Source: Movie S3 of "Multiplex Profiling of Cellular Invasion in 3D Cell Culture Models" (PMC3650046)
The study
The authors develop a microplate-based assay in which cells are seeded on top of a 3D collagen I gel, and use confocal imaging and image analysis to measure where the cells are relative to the gel.

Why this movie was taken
It is a live-imaging check of the assay, which is otherwise read out in fixed cells. MLg mouse lung fibroblasts were loaded with the red cell-tracker dye CMTPX (labels whole cells, not a specific protein) and seeded on a collagen gel cast in a 3.5 cm dish; the methods state that the gel contained 5 ng/ml TGFβ1. The collagen itself is not labelled. Single panel: a 3D maximum intensity rendering, seen from the side, with X, Y and Z axes in µm (Z vertical). Each large red object is one cell; the small speckles are background noise, according to the authors. Confocal z-stacks (245 µm) were taken every 30 min, starting within 1 h of seeding; the printed clock runs from 0 to about 3 days 17.5 h. Scale bar 70 µm.

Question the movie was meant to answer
Where are the fibroblasts relative to the gel over time, and does any cell's depth change, when and by how much?

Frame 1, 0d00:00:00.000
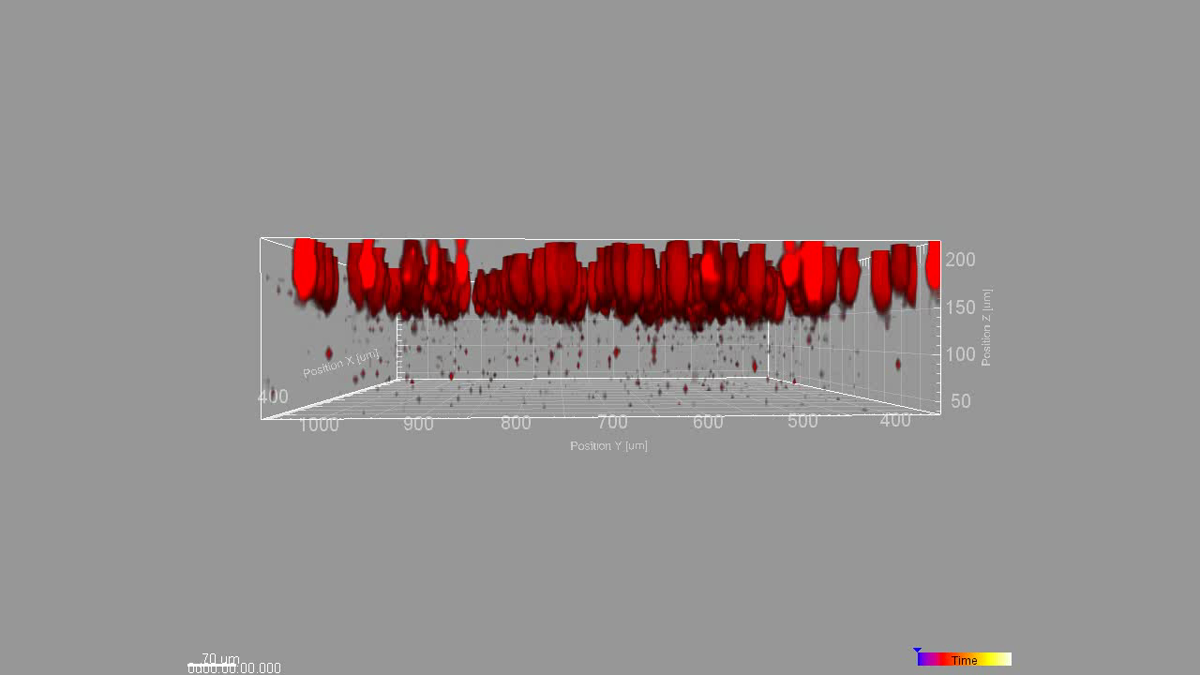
The MLg fibroblasts have only just been seeded and still sit as a single population on the collagen, so this frame gives the starting depth for any invasion. Every large CMTPX-loaded body lies in one crowded band, with lower ends at roughly Z 140–160 µm and no cell body below it. The gel is unlabelled, so its surface must be inferred from this shared level; the speckles underneath are background, not early invaders. The cells' apparent height of 50 µm or more is probably mostly axial blur, and some are cut off at the top of the volume, so the columns do not report true cell shape and the thin tails beneath a few cells cannot be read as protrusions.

In other work, fibroblasts grip collagen I through integrins such as α2β1, pull on the fibres with actomyosin, and enter by squeezing through pores or cutting fibres with membrane-bound proteases such as MT1-MMP. TGFβ1, present in this gel, generally promotes contractility and matrix remodelling and can stimulate invasion. The experiment asks whether and when individual cells leave the layer. A lone cell descending would indicate invasion, whereas the whole layer sinking together could instead mean gel compaction or focal drift.

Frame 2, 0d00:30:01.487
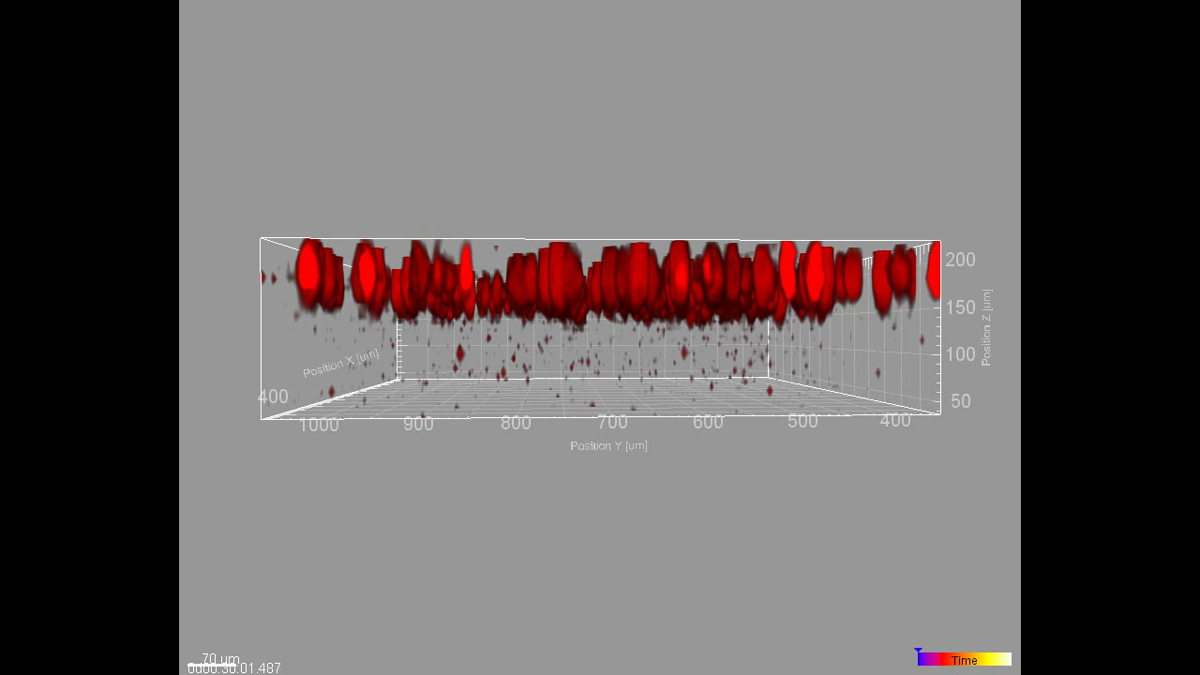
The fibroblasts remain one surface population half an hour on, and none has entered the gel: their lower ends still lie at roughly Z 140–160 µm, with no cell body below. What changes is within the layer, where some cells shift slightly sideways or alter their outlines and neighbours separate a little, as in the sparse stretch near Y 800–850. This would fit cells settling, forming their first integrin contacts with collagen and starting to spread or crawl, but side-on blur and overlap hide the adhesions and true shapes.

The thin tail beneath a cell near Y 400 has gone while that cell kept its depth, which supports not counting it as an invasive protrusion. The speckles below have a new arrangement, as expected of noise. With the layer's depth steady, there is also no sign yet of gel compaction or a large focal drift. In other work, invasion into collagen usually takes hours to days, so this early lack of descent says little about the effect of TGFβ1.

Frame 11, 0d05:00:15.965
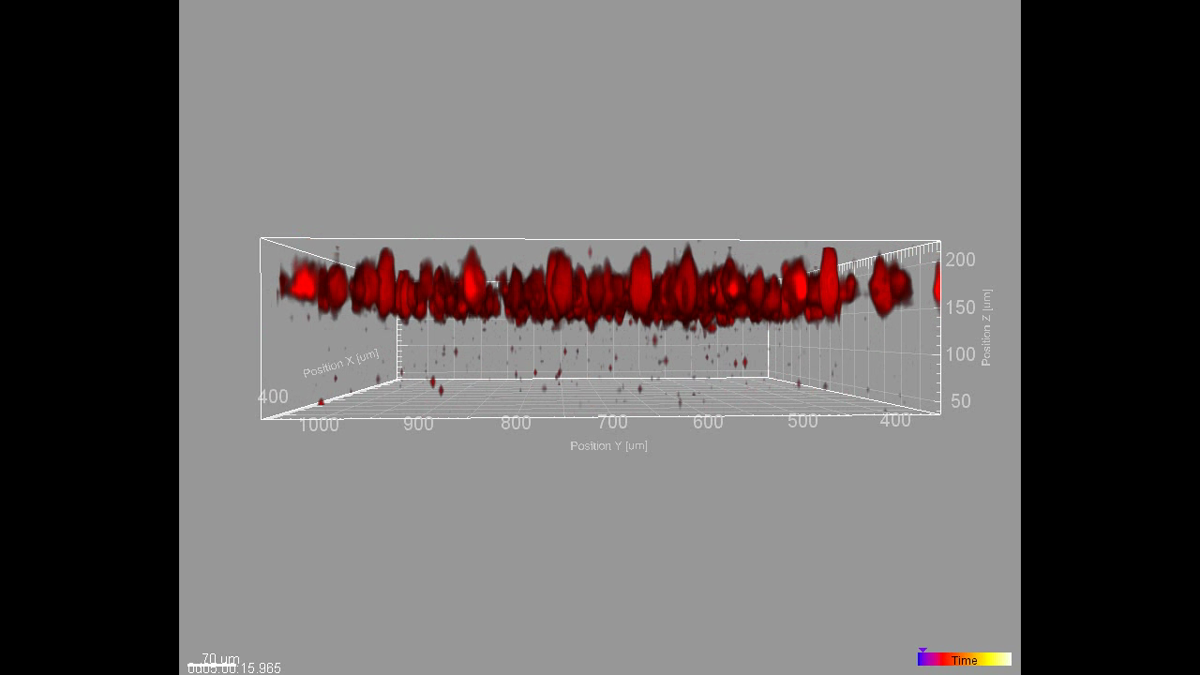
The fibroblasts appear to be settling and spreading on the collagen rather than entering it. The tops of most cells drop from about Z 200–215 µm to roughly 180–200 µm, mostly by about 3 h, while their lower ends stay near Z 140–150 µm. The layer therefore thins from above, which argues against gel compaction or focal drift, since either should lower both edges. Near Y 1000 a tall cell body has given way to a shorter, broader one, as expected when a rounded cell spreads. Underneath, integrin adhesions and actin-driven protrusion are probably flattening the cells. Dye dilution or bleaching could also shrink the blurred outlines, so the height loss is not a pure measure of shape.

A few cells remain tall and may be poorly spread, or simply brighter. Neighbours close a gap near Y 970 by about 2 h and a narrow one is open there again at 5 h, while another opens near Y 820; this is consistent with crawling along the surface. No cell body has separated downward, so invasion has not visibly begun by 5 h.

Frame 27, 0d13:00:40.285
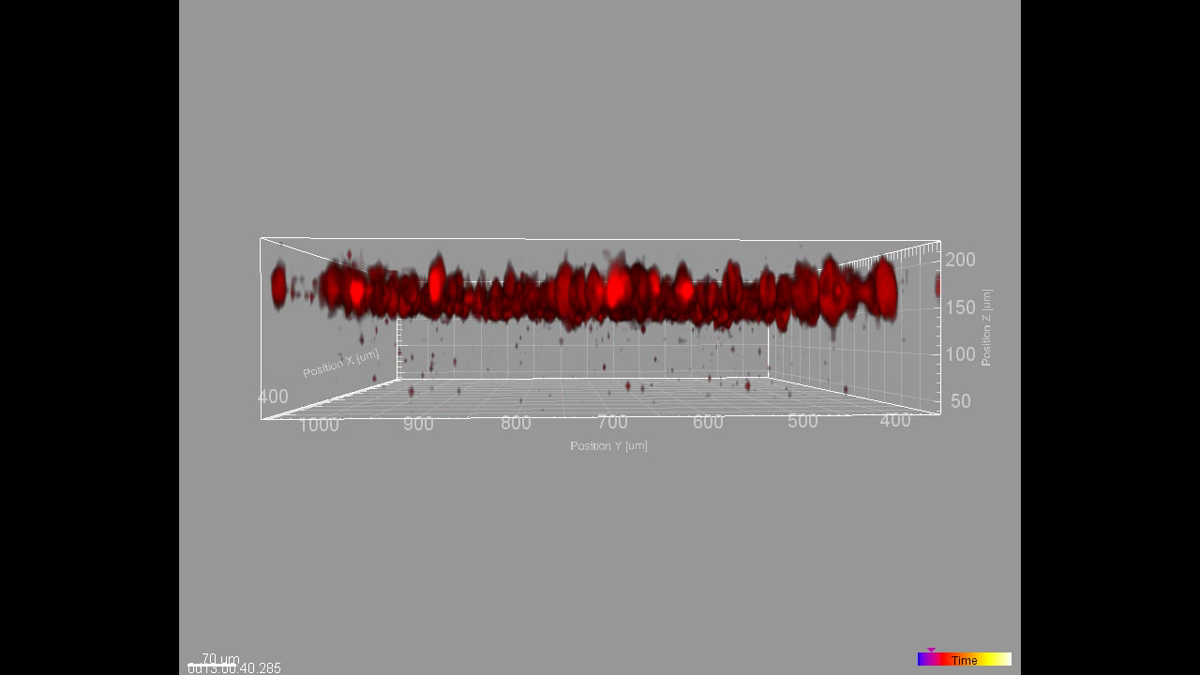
The fibroblasts are migrating over the collagen but still not entering it. Their lower ends stay near Z 140 µm, and small dips, such as those near Y 740 and 520, are no larger than the frame-to-frame variation. Meanwhile the cells keep changing neighbours: a gap opens near Y 1000, leaving one cell apart at the edge, while the gap near Y 420–450 closes between about 11.5 and 13 h. Actin-driven protrusion, new integrin adhesions and rear retraction probably power this crawling, with grip on the fibres used for sideways traction.

The tall cell near Y 470 keeps its place throughout, but between about 12 and 13 h its top comes down from about Z 215 to 203 µm and it dims and broadens, as expected of a cell that spreads late. A narrow, bright body near Y 440–450, seen to about 10.5 h and then replaced by several small, dim ones, could be a cell briefly rounding, perhaps for division, but no daughters can be resolved. TGFβ1 has therefore produced no visible invasion by 13 h, and the steady lower edge gives no sign of gel compaction.

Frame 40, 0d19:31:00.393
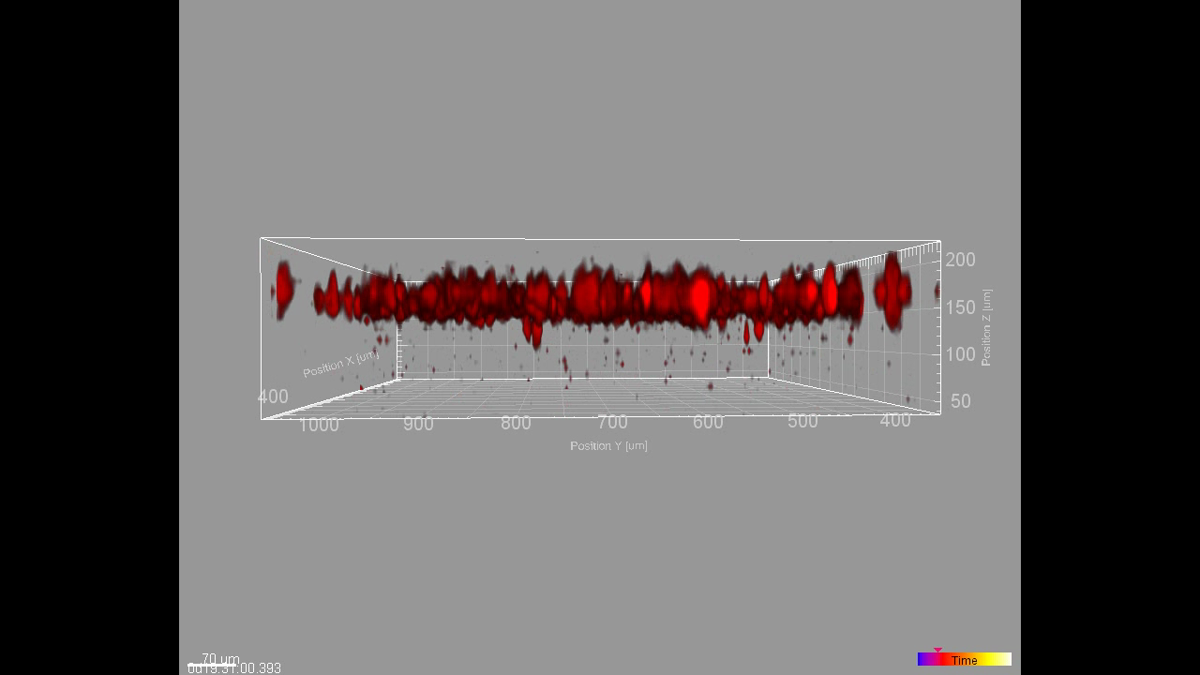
The first fibroblasts now appear to be entering the collagen, at two places, while the rest of the population stays on the surface. Between about 15 and 16 h, dye-filled extensions emerge below the layer near Y 760 and 525, reaching about Z 105–110 µm, some 25 µm beneath their neighbours. They persist to 19.5 h without going clearly deeper: a quick entry, then a pause. The second site becomes two narrow bodies, one now only thinly joined to the layer. The layer's lower edge stays near Z 135–140 µm, so focal drift or uniform compaction cannot explain these local descents.

These are probably leading protrusions, or cells squeezing through pores, using integrin grip, actomyosin pulling and perhaps MT1-MMP cleavage. Local dimpling of the gel is possible too. Both sites shift about 25 µm toward higher Y, but the surface layer as a whole moves by only a few micrometres over the same hours. Movement of the stage therefore does not account for the shift; the two extensions more likely crawl just under the surface, or a local pull on the gel carries them. TGFβ1's role cannot be isolated.

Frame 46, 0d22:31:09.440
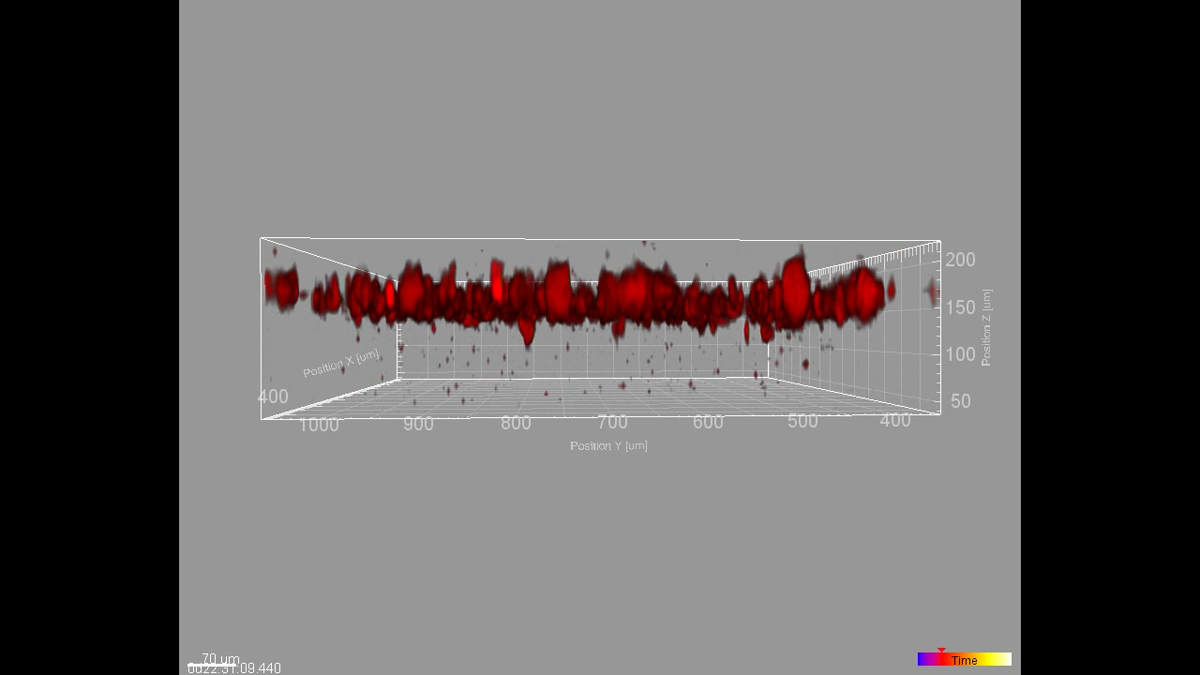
The invading fibroblasts have stalled at shallow depth: over these 3 h neither entry site gets clearly deeper. The body near Y 790 still hangs from the layer to about Z 110 µm, and the narrow one near Y 560 stays at about Z 110–115 µm, barely joined to the cells above. Its partner near Y 540 shortens into the layer by about 20.5–21 h and reappears by 22 h, more like a probing protrusion that extends and retracts than a committed cell. Holding position for hours probably means the leading ends are anchored by integrins while the bulkier rear or nucleus is held up by collagen pores, which MT1-MMP might widen.

A small dip near Y 695 is clear only at 22.5 h, so it is not yet a third entry. In the layer, cells keep rearranging: the very bright body near Y 600–620 is briefly two-lobed at about 20.5–21 h, then lost by 22 h. Division is possible, but overlap prevents confirmation. The layer's lower edge remains near Z 135 µm, so most cells are still on the surface.

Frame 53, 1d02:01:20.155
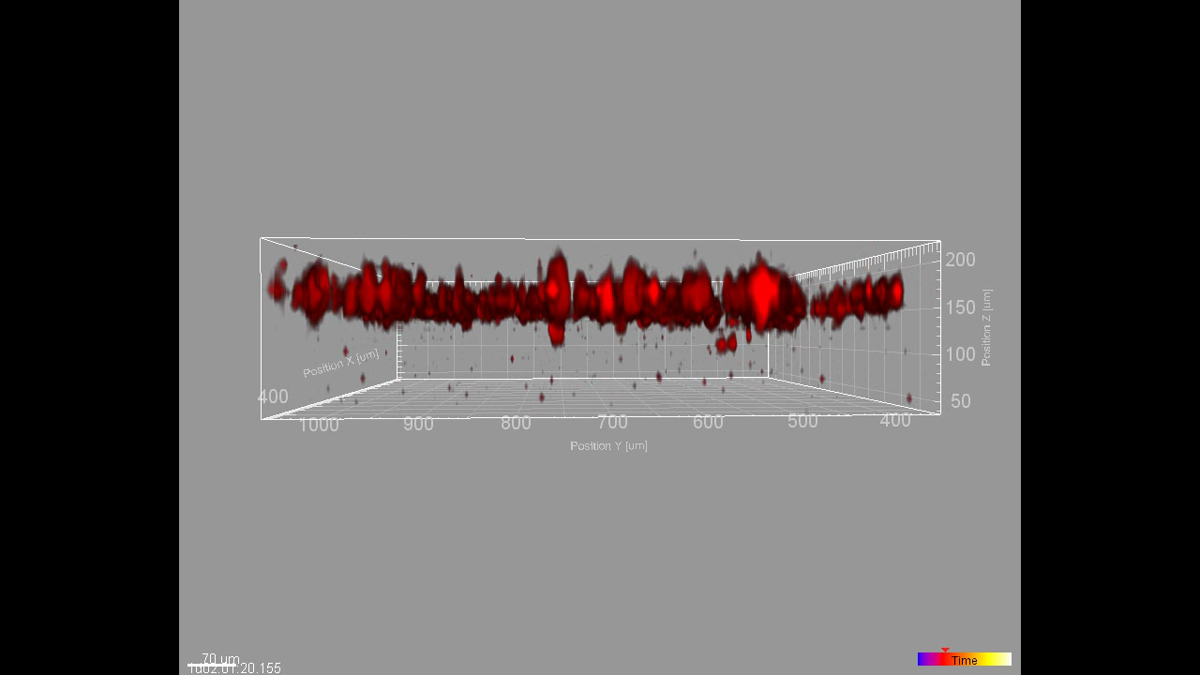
The first fibroblast material has now separated fully from the surface layer. The partner body that hung near Y 535–540 to about Z 112 µm until 1d00:00 is lost there as a larger body appears beside the narrow one near Y 557 at 1d00:30; this then moves on through Y 566 and 572, is almost detached by 1d01:30, and by 1d02:00 lies near Y 575–585 as two touching lobes at about Z 105–120 µm. If these are one cell, it travelled about 20 µm/h sideways just under the surface before letting go. The layer's lower edge stays near Z 135 µm, so this is local entry rather than gel sinking. The separation probably reflects the rear releasing its adhesions and being pulled through by actomyosin, with proteolysis possibly widening the path. The lobes could be one constricted cell, two cells, a division or shed fragments; a link too dim or thin to see also remains possible.

The older narrow body near Y 557 stays in place and did not lead the advance. The projection near Y 788 moves steadily to about Y 759 over the 3.5 h at nearly constant depth, about Z 107–112 µm, so it migrates laterally. The two sites move toward each other, so shared drift cannot explain this shift. The dip near Y 695 comes and goes without deepening.

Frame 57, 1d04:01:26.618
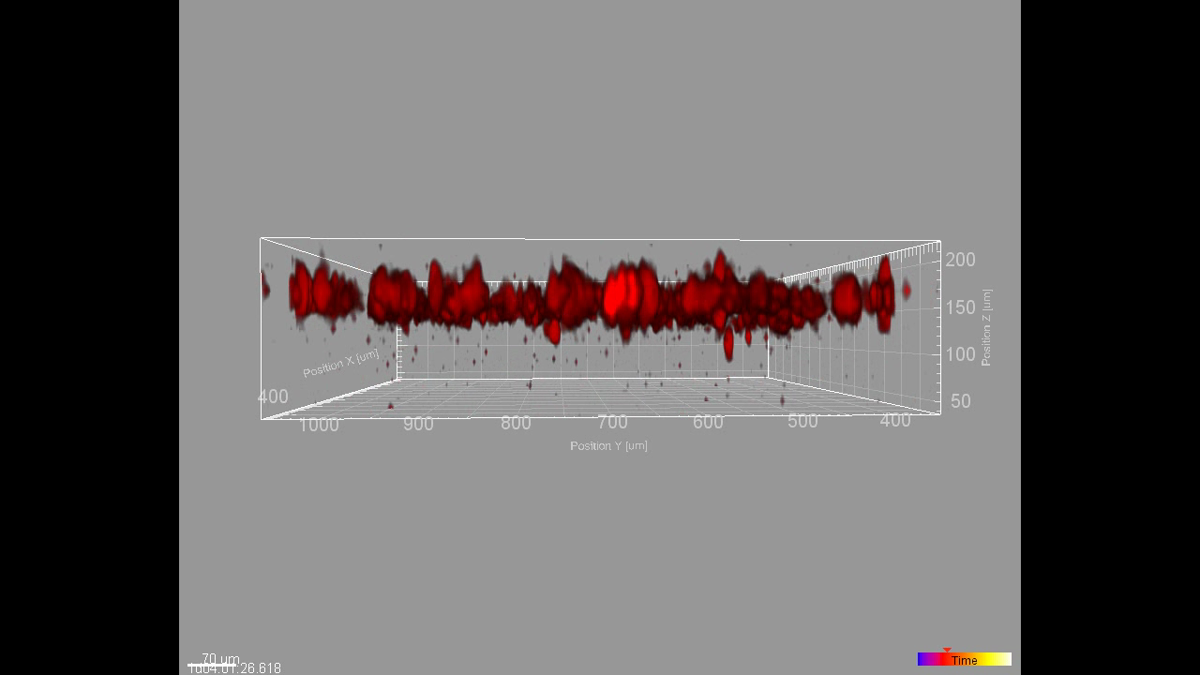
The separated fibroblast material is reorganizing into one elongated body that reaches slightly deeper into the collagen. The two lobes merge by about 1d02:30–03:00 and the body then narrows vertically near Y 575–580, its lower end moving from about Z 105 to 95 µm. This favours one constricted or bent cell over a completed division or scattered fragments, although overlap along X could hide two bodies. Its upper end also stretches back toward the layer, so the cell has lengthened more than it has travelled. Probably the front is gripping fibres through integrins while actomyosin draws the body into a pore.

The other sites are not advancing: the projection near Y 757 holds at about Z 110 µm, and the thin one near Y 557 persists. The dip near Y 690 now lasts at least 1.5 h, making it a candidate third shallow entry rather than a purely transient one. On the surface, gaps open near Y 950 and 480 as cells rearrange, while the layer's lower edge stays near Z 135 µm, arguing against bulk gel sinking.

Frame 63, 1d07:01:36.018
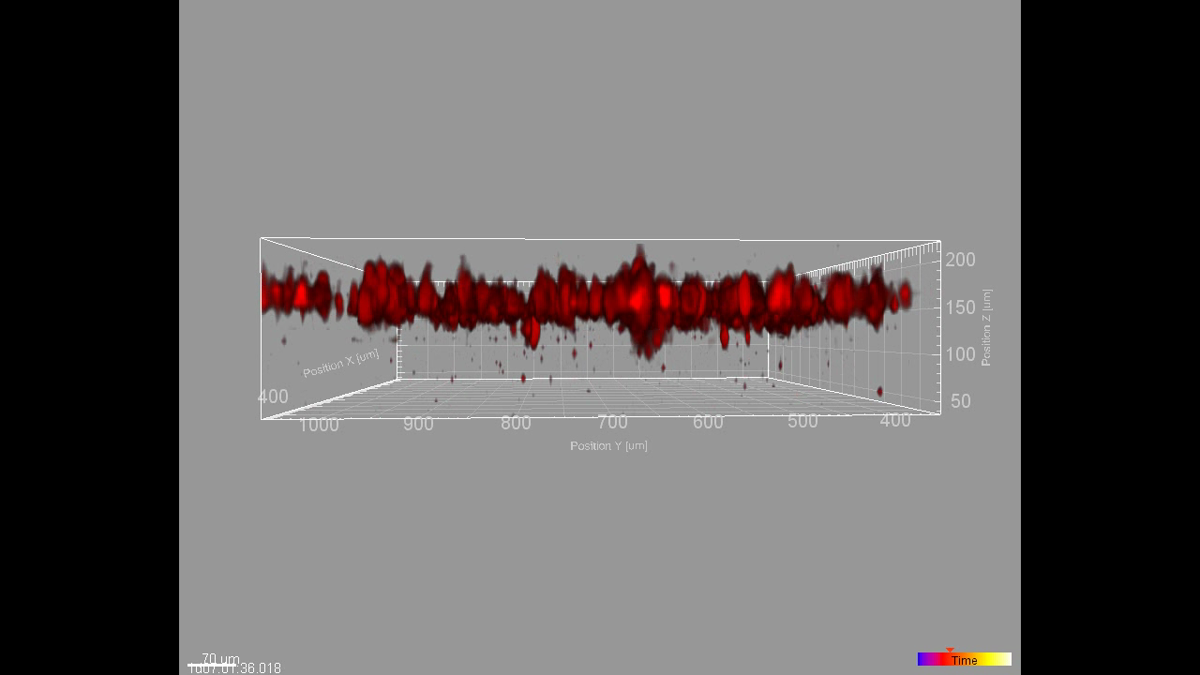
The most deeply placed fibroblast is now losing depth rather than invading further. Its lower end stays near Z 95 µm until about 1d04:30, rises to roughly Z 105 µm by 1d05:00 and then holds there, while its upper end rejoins the layer near Y 583. The earlier separation therefore looks incomplete or reversible; a thin, undetected link may have persisted. Probably the leading adhesions slipped or were released and actomyosin pulled the front back, as in probing.

The other projection stays near Z 105–110 µm but moves step by step from about Y 760 to 784, mostly by 1d05:30, turning back along the stretch it had just covered. The first site barely moves, so this is one cell, or its leading tip, crawling to and fro beneath the surface rather than shared drift.

Beneath the bright cell near Y 670, a broad dip fluctuates, then reaches about Z 100 µm at 1d07:00. The cell's top rises too, so rounding or axial blur is as plausible as entry. The rest of the layer's lower edge stays near Z 135 µm, leaving most fibroblasts on the surface.

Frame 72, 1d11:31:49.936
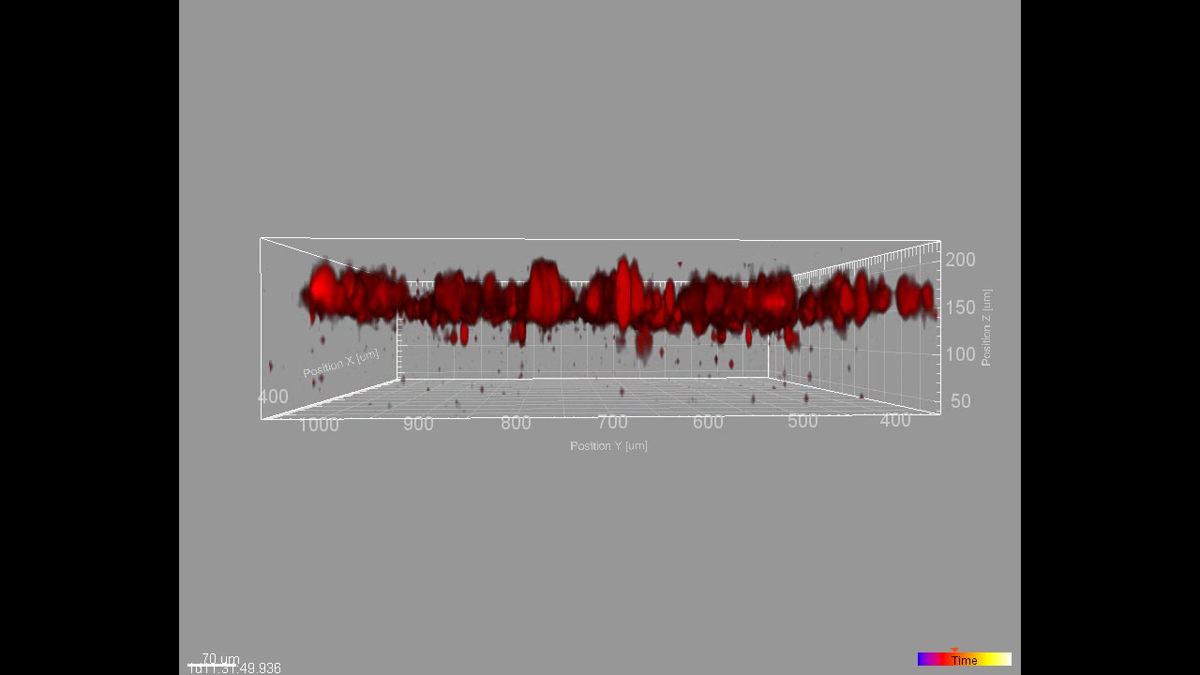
Fibroblasts are probing the collagen at more places, and they travel farther sideways than down. A new projection appears beneath the layer near Y 812 by 1d08:00 and moves steadily to about Y 854 by 1d11:30, some 12 µm/h, staying at about Z 110 µm and becoming a compact body only thinly joined to the layer. Its neighbour shifts only from about Y 785 to 799, so this is probably a cell crawling just below the surface, not drift. Horizontal travel at constant depth may mean fibres or pores are easier to follow sideways than downward.

The broad dip near Y 660–670 breaks up, and by 1d08:30 a discrete projection hangs near Y 635, already reaching Z 100 µm. It stays near Y 640 until about 1d10:00, then moves to Y 668 by 1d11:30 with its front at Z 95–100 µm, probably held by the same few fibres it pulls on. The tall bright cell lies apart near Y 690, so entry now looks more likely than rounding or axial blur of that cell.

The projection near Y 583 is still attached: it dips to about Z 102 µm near Y 575, then shortens to Z 112 µm near Y 589, as in probing. Another, near Y 517 from 1d08:30, reaches Z 105 µm. The layer's lower edge stays near Z 135 µm, so most cells remain on the surface.

